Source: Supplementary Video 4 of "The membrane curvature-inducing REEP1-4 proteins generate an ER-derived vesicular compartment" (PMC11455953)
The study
REEP1-4 belong to a family of membrane proteins that generate high membrane curvature; some relatives shape the endoplasmic reticulum (ER). The authors ask where REEP1-4 sit in mammalian cells and what determines that location, using tagged and endogenous proteins, mutants and live imaging.

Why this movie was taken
It is one of several live-cell movies comparing REEP1 with the ER. Live human U2OS cells stably express wild-type REEP1 fused to mCherry (REEP1-mCh, magenta) and are stained with DiOC6 (green), a lipophilic dye used here to show ER membranes. No other treatment is stated. Single merged panel, confocal fluorescence, 37 °C. Acquisition is described as in an earlier movie of the set: 2 s intervals for 2 min; the file has 50 frames, so the exact span shown is uncertain, and no clock is printed. Scale bar 2 µm. A white circle in the opening frame marks a magenta spot chosen by the authors. The bright green rounded and rod-shaped bodies are not named.

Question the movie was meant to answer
How does the REEP1-mCh signal, including the circled spot, behave over time relative to the DiOC6-stained ER?

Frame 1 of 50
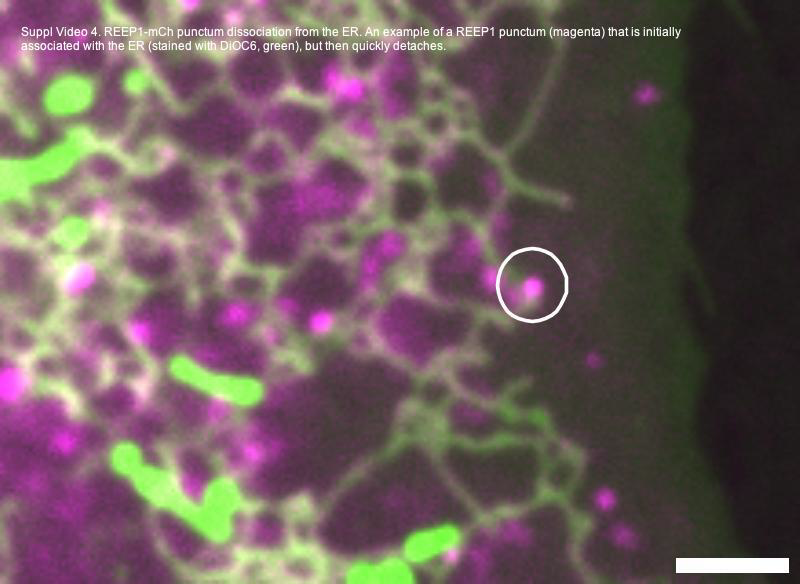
This is the thin edge of a living U2OS cell, where the ER spreads as a network of membrane tubules joined at three-way junctions, with cytosol filling the meshes. ER tubules are continually extended, slid and fused, often along microtubules, and their high curvature is stabilised by hairpin proteins such as the reticulons and REEP5. REEP1 is related to REEP5, so the experiment asks whether its membrane is simply part of this network or can separate from it.

At the start, REEP1-mCh occupies two kinds of place. It overlaps DiOC6 along many tubules, especially toward the cell interior, while some peripheral tubules carry mostly dye. It also concentrates in compact puncta, some against tubules and a few in peripheral cytosol with no resolvable ER beside them. These are probably small vesicles or highly curved membrane patches near the resolution limit; the hazier patches may be out-of-focus puncta. The circled punctum lies at the outer margin of the network with some DiOC6 signal at its base, consistent with ER contact, although one frame cannot distinguish continuity, tethering or chance proximity. The caption says it will detach, which later frames must show. The intensely stained rods are probably mitochondria, since DiOC6 also accumulates in them according to membrane potential.

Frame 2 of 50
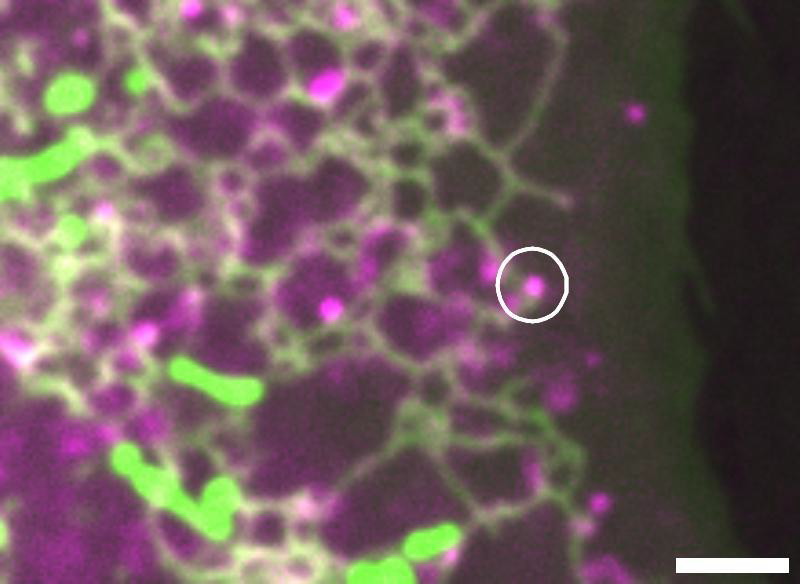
REEP1 puncta are already moving independently of the ER, while the circled one holds its place. The isolated punctum in the peripheral cytosol, with no resolvable tubule beside it, shifts about 0.4 µm, and one in an interior mesh moves about 0.3 µm, assuming each is the same object in both frames. Most nearby tubules and junctions keep their layout, and the rod-shaped, presumably mitochondrial bodies barely move, so the whole cell is not drifting. This favours small, mobile REEP1-containing membranes over fixed patches of the network. At the stated 2 s interval these steps could be diffusion or brief motor-driven movement; one step cannot separate them.

The hazier REEP1 patches are rearranged within the meshes, probably as puncta move through the focal plane or during exposure. The circled punctum remains at the network margin. The DiOC6 at its base looks less distinct, but that change is too small to call detachment.

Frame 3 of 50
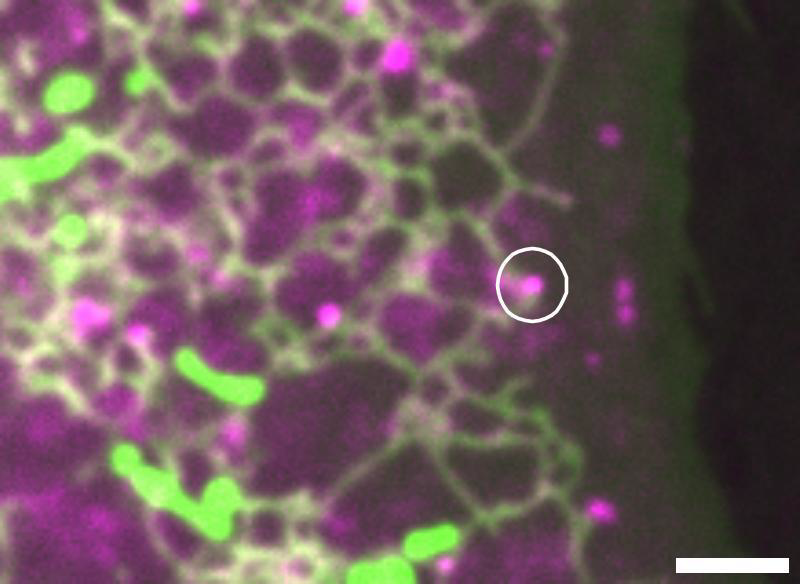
REEP1-containing membranes now show a wide range of mobility while the ER beneath them holds its shape. The large bright punctum in the upper interior, stretched along its path in the last frame, has probably moved about 1.4 µm to a neighbouring mesh, crossing the tubules between them. At the stated 2 s interval that is roughly 0.7 µm/s, within the range known for microtubule motors and large for diffusion of a vesicle in crowded cytoplasm, though one step cannot prove transport. The isolated peripheral punctum shifts about 0.6 µm, now back toward the network, while the one in the interior mesh barely moves, perhaps tethered or confined. A pair of puncta, or one object caught moving, appears in tubule-free peripheral cytosol, having travelled there or entered focus.

The circled punctum stays put, with more REEP1 signal on its network side, so it has not separated.

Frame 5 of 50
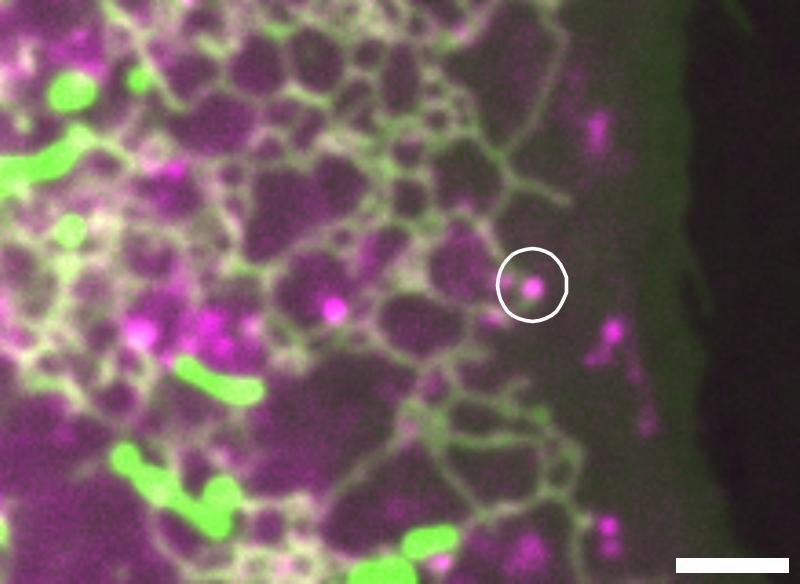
REEP1-containing membranes keep redistributing through a nearly static ER, and the circled punctum now looks more isolated. It has hardly moved, but the REEP1 signal that trailed toward the network in frame 4 is gone, leaving a compact spot with a dim gap before the REEP1 signal at the network edge. Faint DiOC6 remains beside it, so this could be a neighbouring vesicle leaving, a thin link dropping below detection, or real separation. Its steadiness suggests that something, perhaps an ER tether or cytoskeleton, still holds it.

Elsewhere, the fast upper punctum has probably moved about 1.2 µm further, to the edge of the view, then disappeared, which strengthens the case for motor transport. The peripheral pair gives way to a brighter spot with faint strands, either small tubular carriers or vesicles smeared by movement during exposure. Several REEP1 bodies now cluster beside a presumed mitochondrion, after a brief streak crossed the interior nearby; whether they are the same objects is unclear. The interior-mesh punctum only jiggles, consistent with confinement.

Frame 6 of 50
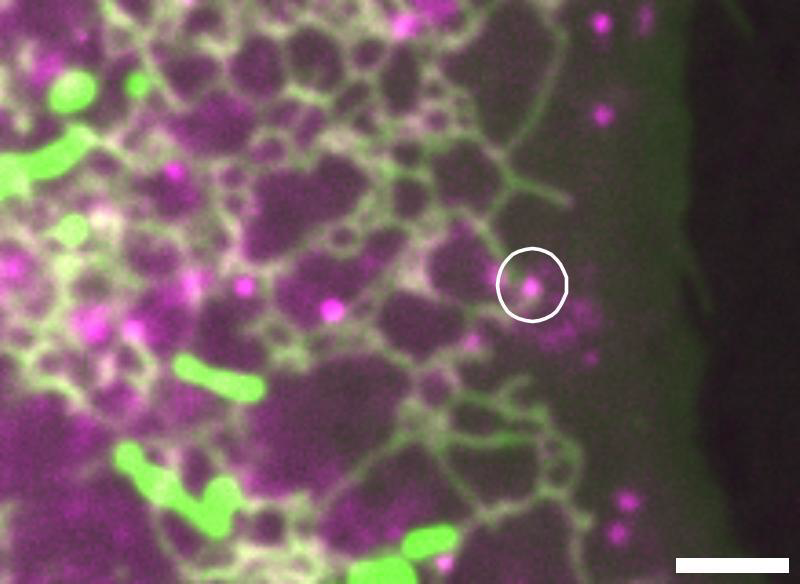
REEP1-containing membranes disperse again while the ER and presumed mitochondria largely keep their layout, so proximity between puncta is short-lived. The cluster beside the presumed mitochondrion has broken up. A compact punctum now lies about 0.8 µm away near neighbouring tubules and may have come from the cluster, though identities are uncertain in so crowded a region. This argues against a lasting attachment of the whole group to that organelle.

In the periphery, the bright spot with strands is gone and a diffuse REEP1 patch lies closer to the network. It is probably the same membranes moving inward, blurred by motion or defocus. The lower pair shifts about 0.3–0.5 µm and spreads apart, which suggests two separate bodies rather than one rigid structure.

The circled punctum and the interior-mesh punctum barely move, consistent with tethering or confinement. The circled one still has faint DiOC6 beside it, and no departure from the ER is visible.

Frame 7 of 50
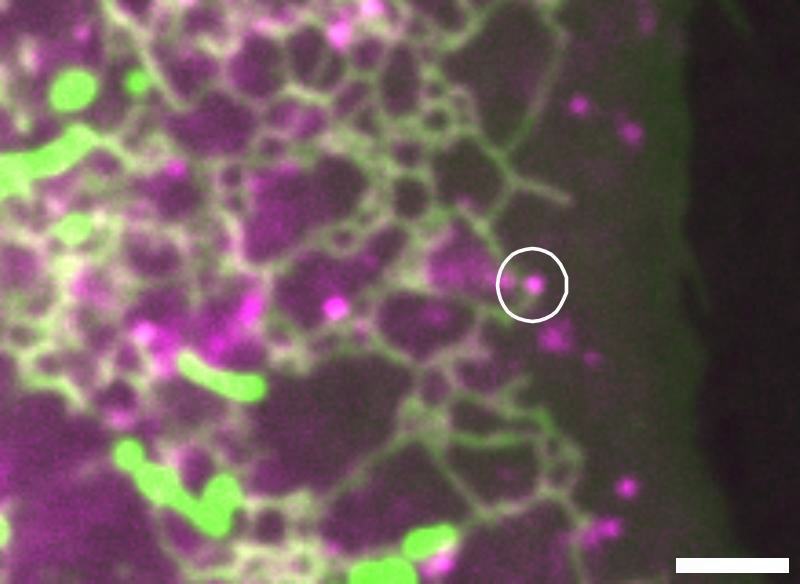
REEP1-containing membranes are mobile again at several sites while the tubules and presumed mitochondria stay largely in place. Near one presumed mitochondrion, REEP1 re-forms elongated bodies, one reaching its end and another streaked across the adjacent mesh. They could be tubular carriers or puncta smeared by movement during exposure. Their return supports repeated passage through this crowded region more than lasting attachment.

In the periphery, the diffuse patch is replaced by a more compact spot close by, consistent with the same membranes slowing or returning to focus. The lower pair separates further: one member shifts about 0.3 µm, while the other becomes a streak reaching toward the nearest ER tubule, too briefly to show contact. Higher up, two puncta now lie close together where there was one, and another has vanished. It may have joined them by a 1.5–2 µm run, but identities are ambiguous.

The circled punctum stays fixed beside faint DiOC6, with a fainter REEP1 spot on its network side, so tethering or a thin link remains possible.

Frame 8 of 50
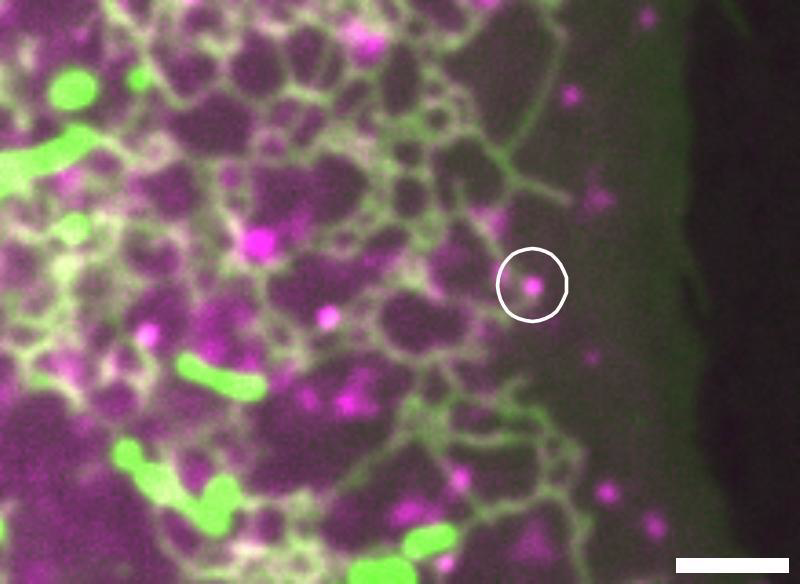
REEP1-containing membranes have redistributed across several ER meshes, and the ER itself makes one clear change. Where an upper-margin mesh was empty a frame ago, a new tubule about 0.5 µm long now projects from its lower edge. It probably grew or slid out within the interval, although entry into focus is possible; no compact REEP1 punctum marks its tip. Surrounding tubules and presumed mitochondria keep their layout.

The elongated REEP1 bodies beside one presumed mitochondrion are gone, and a large compact punctum now sits against a tubule junction about 1.1 µm away. It may be one of them after a rapid move, now stopped at the ER or crossing it. Other puncta appear in lower meshes that held little REEP1 before, including a loose cluster, having travelled there or risen into focus. Such abrupt turnover fits small mobile membranes better than slow remodelling of ER domains.

In the periphery, the streak that reached toward an ER tubule is gone and a compact spot now lies well away from it, so any contact was probably brief, though the two neighbouring bodies could have swapped places.

The circled punctum still holds its position as the REEP1 spot on its network side dims, so its hold does not depend on a bright REEP1 link; faint DiOC6 nearby leaves an ER tether possible.

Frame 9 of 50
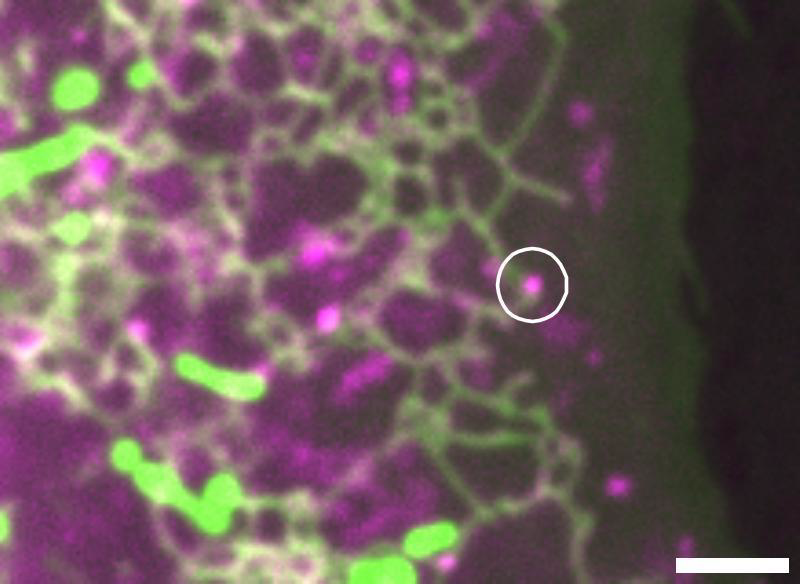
REEP1-containing membranes keep passing through a nearly fixed ER, and their stops beside tubules are mostly brief. The large punctum that sat against a junction has gone, and a similarly bright, less compact body lies about 1 µm away in the neighbouring mesh. If they are the same object, it was crossing the ER rather than anchored there. The loose cluster below gives way to one slanted streak, probably puncta smeared along a shared path or a short tubular carrier. A punctum overlying a lower tubule has also gone, leaving the tubule intact, so it was not a stable ER domain.

In the periphery, one member of the lower pair shifts about 0.2 µm while a fainter spot appears nearer the cell edge, possibly its partner moving outward. A diffuse patch appears about 0.9 µm from the circled punctum, probably a vesicle entering focus or moving during exposure; the circled punctum itself did not supply it by leaving. Both that punctum and the interior-mesh one stay put, supporting a distinct, restrained population.

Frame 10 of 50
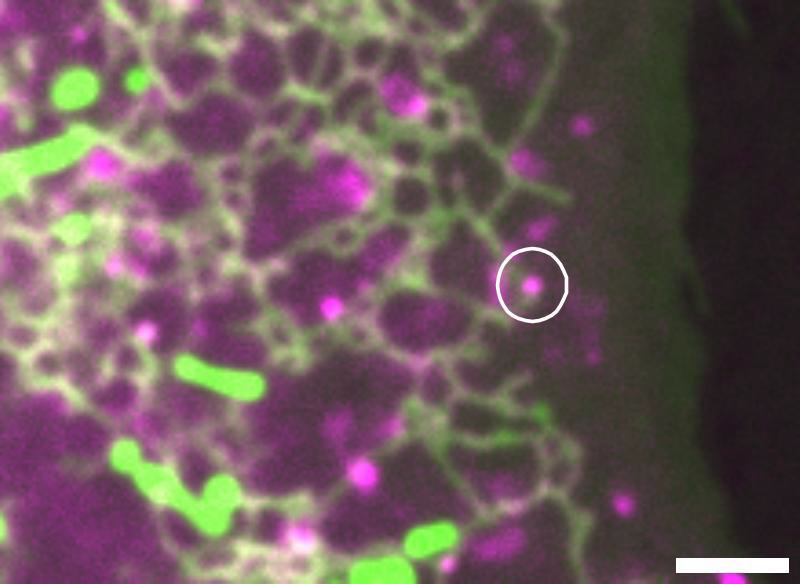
REEP1-containing membranes continue to shuttle across a largely stable ER. The large interior body is gone from the tubules it overlay, and a similarly bright, hazier one lies about 1.3 µm away at the far side of the mesh above. If it is the same body, it has moved about 1 µm or more in two successive intervals, which favours motor transport. The tubules it leaves are intact, including a small ring it had obscured, so it was probably passing over them. The slanted streak is gone too, and a compact punctum appears about 1.7 µm away, perhaps the same membrane or one entering focus.

In the periphery, an elongated body gives way to two spots nearer the network, one beside a tubule junction. That could be inward movement and ER contact, but not demonstrable fusion. The circled punctum stays fixed, and the interior-mesh one shifts only about 0.2 µm, so restraint persists amid this traffic.

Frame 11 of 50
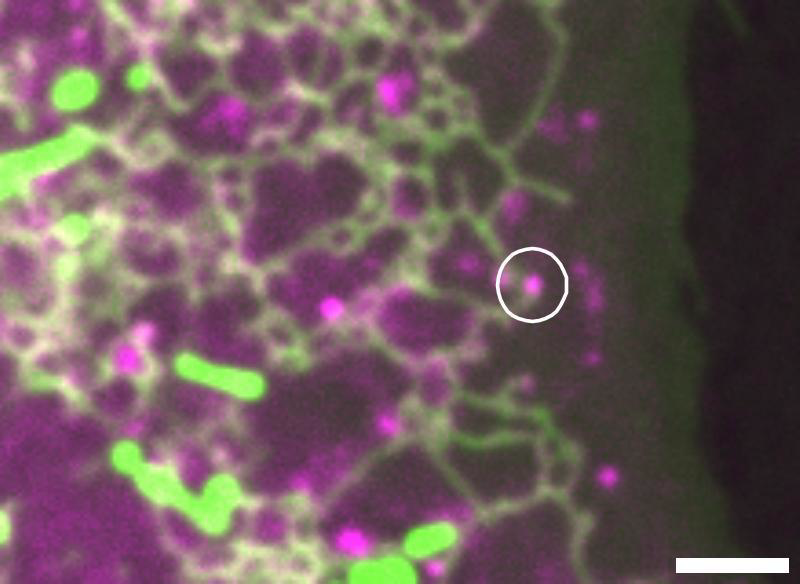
REEP1-containing membranes leave several ER sites at once, while the tubules they overlay remain. The large hazy body in the central interior mesh is gone, leaving that mesh nearly clear. A similar haze appears about 2.5 µm away in a mesh deeper in the cell; one object would need about 1.2 µm/s at the stated 2 s interval, plausible for motor transport, but loss from one focal plane and entry elsewhere would look the same. The bright punctum over a lower tubule has also gone, and that tubule is intact, again suggesting a passing body rather than an ER domain.

In the periphery, the spot beside the tubule junction is no longer there, so that contact, if real, was probably brief. The lower punctum moves about 0.5 µm, and the diffuse patch near the circle becomes a beaded row, perhaps several vesicles or one moving during exposure. The circled and interior-mesh puncta hold still, consistent with tethering or confinement.

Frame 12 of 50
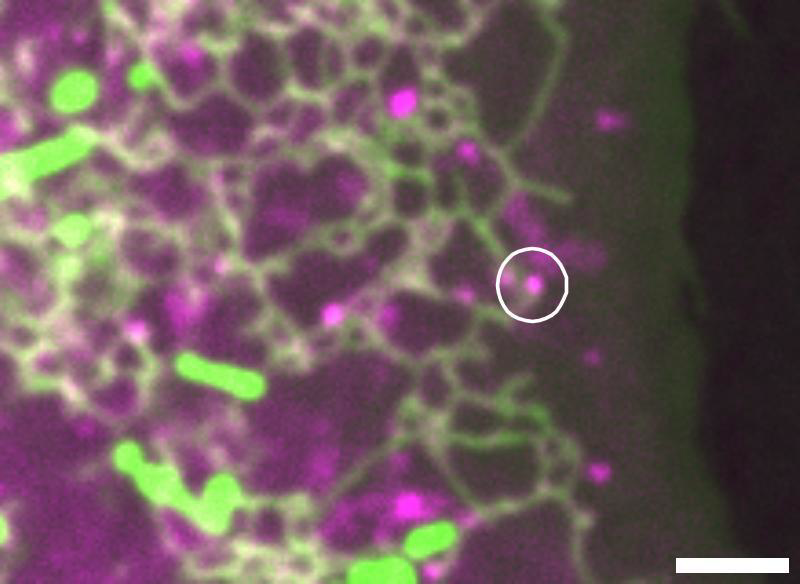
REEP1-containing membranes keep turning over while the ER tubules, including the one recently extended across the upper-margin mesh, stay in place. Beside one presumed mitochondrion, the brighter of two neighbouring REEP1 bodies is gone while its partner stays, and a hazy body appears about 1.4 µm away in the mesh above. Near another, a large punctum has probably moved about 1.1 µm within the same mesh, passing along the mitochondrion without stopping. Both steps would fit motor transport, though identities are uncertain. A REEP1 spot leaves the tip of a short peripheral tubule that itself remains, so it was probably a passing vesicle rather than a stable tip domain.

The newly extended tubule still ends freely inside its mesh. A bright punctum appears in the same mesh but not at the tubule's tip, so nothing here shows REEP1 riding on it.

In the periphery, the lowest bead of the row stays put while the rest becomes a diffuse patch nearer the circle, which favours several bodies over one smeared vesicle. The circled punctum holds still and the interior-mesh one shifts only about 0.1 µm, so their restraint continues.

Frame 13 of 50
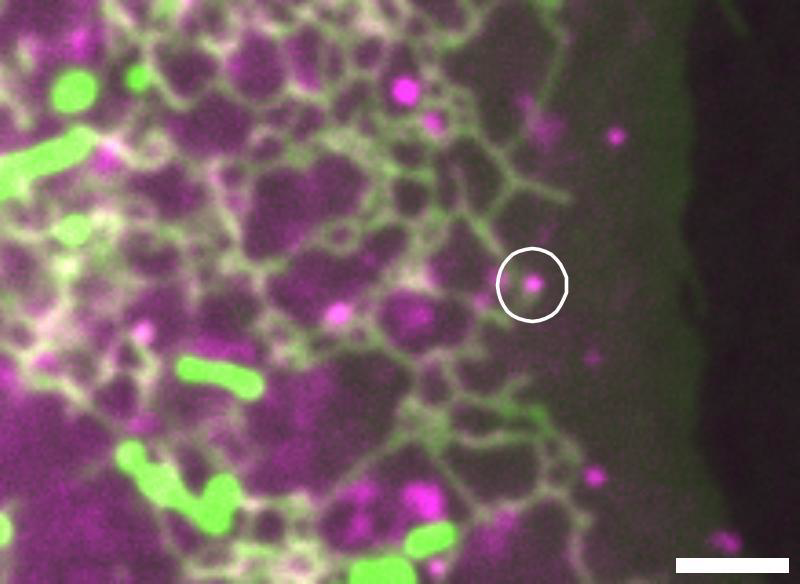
REEP1-containing membranes keep relocating while the ER tubules around them hold their layout, and one body now lies along a presumed mitochondrion. The hazy REEP1 in the mesh above that organelle is gone, and an elongated patch about 0.9 µm away lines its upper side. It may be the same membrane moving alongside, but a new arrival or motion during exposure would look similar. The mitochondrion bends slightly yet stays in place, so the patch's appearance is not simply organelle drift.

In the periphery, the diffuse patches beside the circle disappear and a similar haze appears about 1.5 µm away near an upper tubule. One body could have covered that by motor transport at the stated 2 s interval, though identity is uncertain. Another punctum appears near the cell edge, having travelled there or entered focus.

The circled punctum stays fixed beside faint DiOC6 as these neighbours clear, so its position does not depend on them. The interior-mesh punctum and the faint lowest bead also barely move, consistent with restraint.

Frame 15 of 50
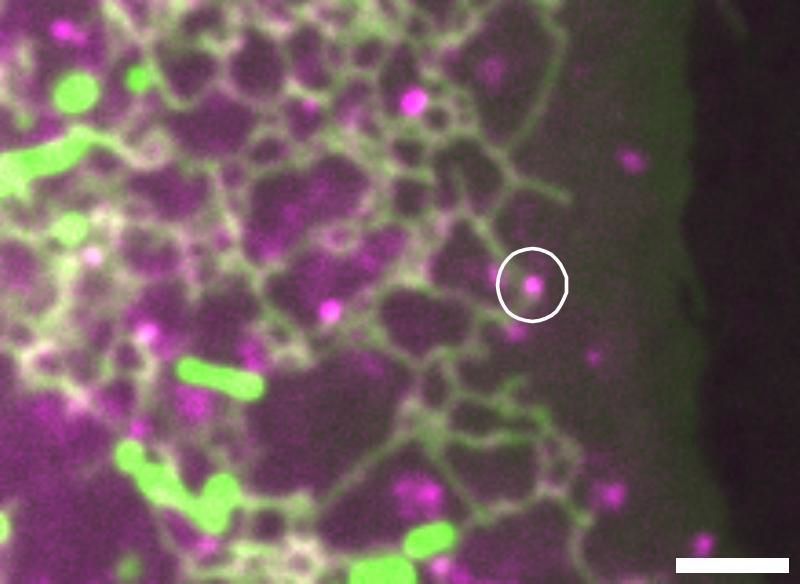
REEP1-containing membranes again pass beside the presumed mitochondria without staying, while the ER layout barely changes. The patch along one mitochondrion has shrunk to a short streak at its end one frame later. Two compact bodies then flank the organelle, so the contact was brief, though whether they derive from the patch is uncertain. REEP1 also clears from the large neighbouring mesh and from a small round one whose tubules stay closed around it, more like bodies leaving or losing focus than ER remodelling.

Close to the circle, a REEP1 spot at the network margin appears to step outward twice, about 0.8 µm in total, ending near the tip of a short ER tubule. It could be a vesicle moving alongside it or REEP1 membrane carried with a growing tip. The circled punctum does not follow. It, the faint lowest bead and, within about 0.2 µm, the interior-mesh punctum hold position, whereas other peripheral puncta shift 0.4–0.5 µm, reinforcing the case for selective restraint.

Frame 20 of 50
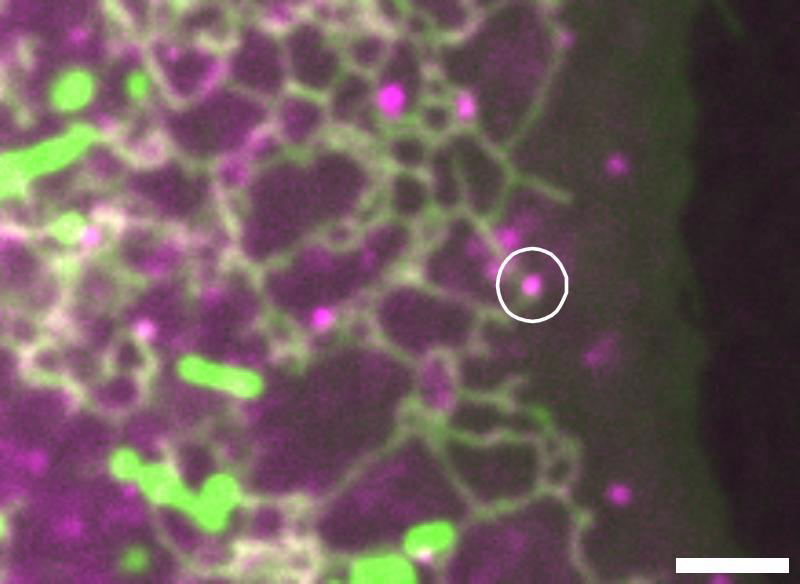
REEP1-containing membranes now show clear runs, reversals and pauses, and the recently extended ER tubule nears the far side of its mesh. Its free end has advanced slightly, making it about 0.9–1 µm long, with no compact REEP1 punctum at the tip.

Beside the circle, REEP1 touches the network side of the circled punctum, then a spot lies higher along the neighbouring tubule and slows there. A separate, fainter REEP1 focus stays at the end of that tubule while the upper spot is present, so at least two bodies are involved. The upper one may be the spot that had stepped outward, but its path cannot be followed securely. The circled punctum joins neither.

The large upper punctum moves about 0.7 µm away, blurs, then returns to within 0.4 µm of its start. Such a reversal could reflect opposing microtubule motors, which reverse even purified vesicles (PMC10662051), or an elastic tether. The isolated peripheral punctum also steps back and forth with little net travel, so mobility need not mean sustained transport. The interior-mesh punctum briefly dims, then brightens within 0.2 µm of its earlier position, probably a focus change rather than loss. The circled punctum stays put, with no visible detachment.

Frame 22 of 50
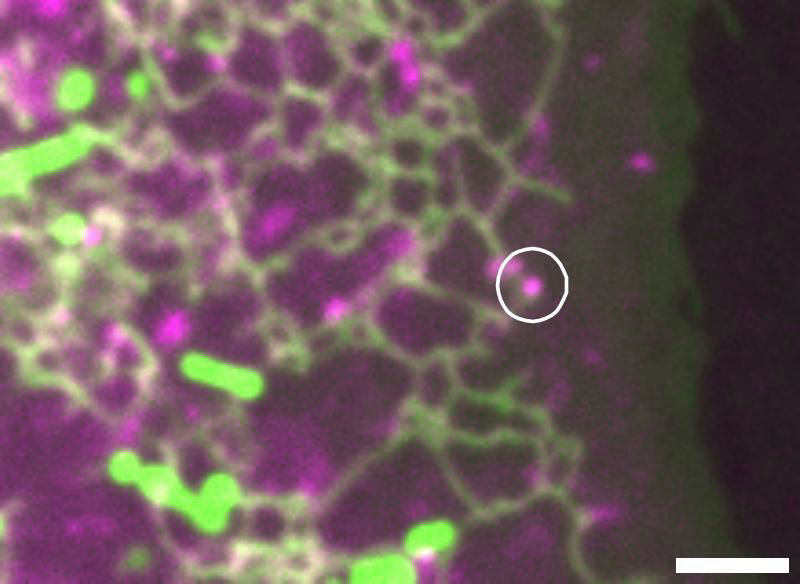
REEP1-containing membranes split between short, slow steps beside the ER and abrupt redistribution deeper in the cell. A large REEP1 body appears near the lower interior, then is gone one frame later as a compact one appears about 2.7 µm away, beside a presumed mitochondrion. A single object would need about 1.4 µm/s, possible for a motor but unproven; focal-plane exchange, or a nearer punctum on an ER loop moving about 0.5 µm, are alternatives.

In the lower periphery, a punctum steps inward about 0.4 µm in total and stretches toward a short ER branch, now close to it, though fusion is not visible. The large upper punctum becomes two-lobed, either two bodies meeting or one moving during exposure.

On the network side of the circle, the upper REEP1 spot is lost as a second spot appears beside the focus at the tubule's end, perhaps the same body having moved down. The circled punctum stays fixed. So does one beside a round, presumed mitochondrion since frame 17, and REEP1 has stayed against the lower side of an oval one since the start, so not every such contact is fleeting.

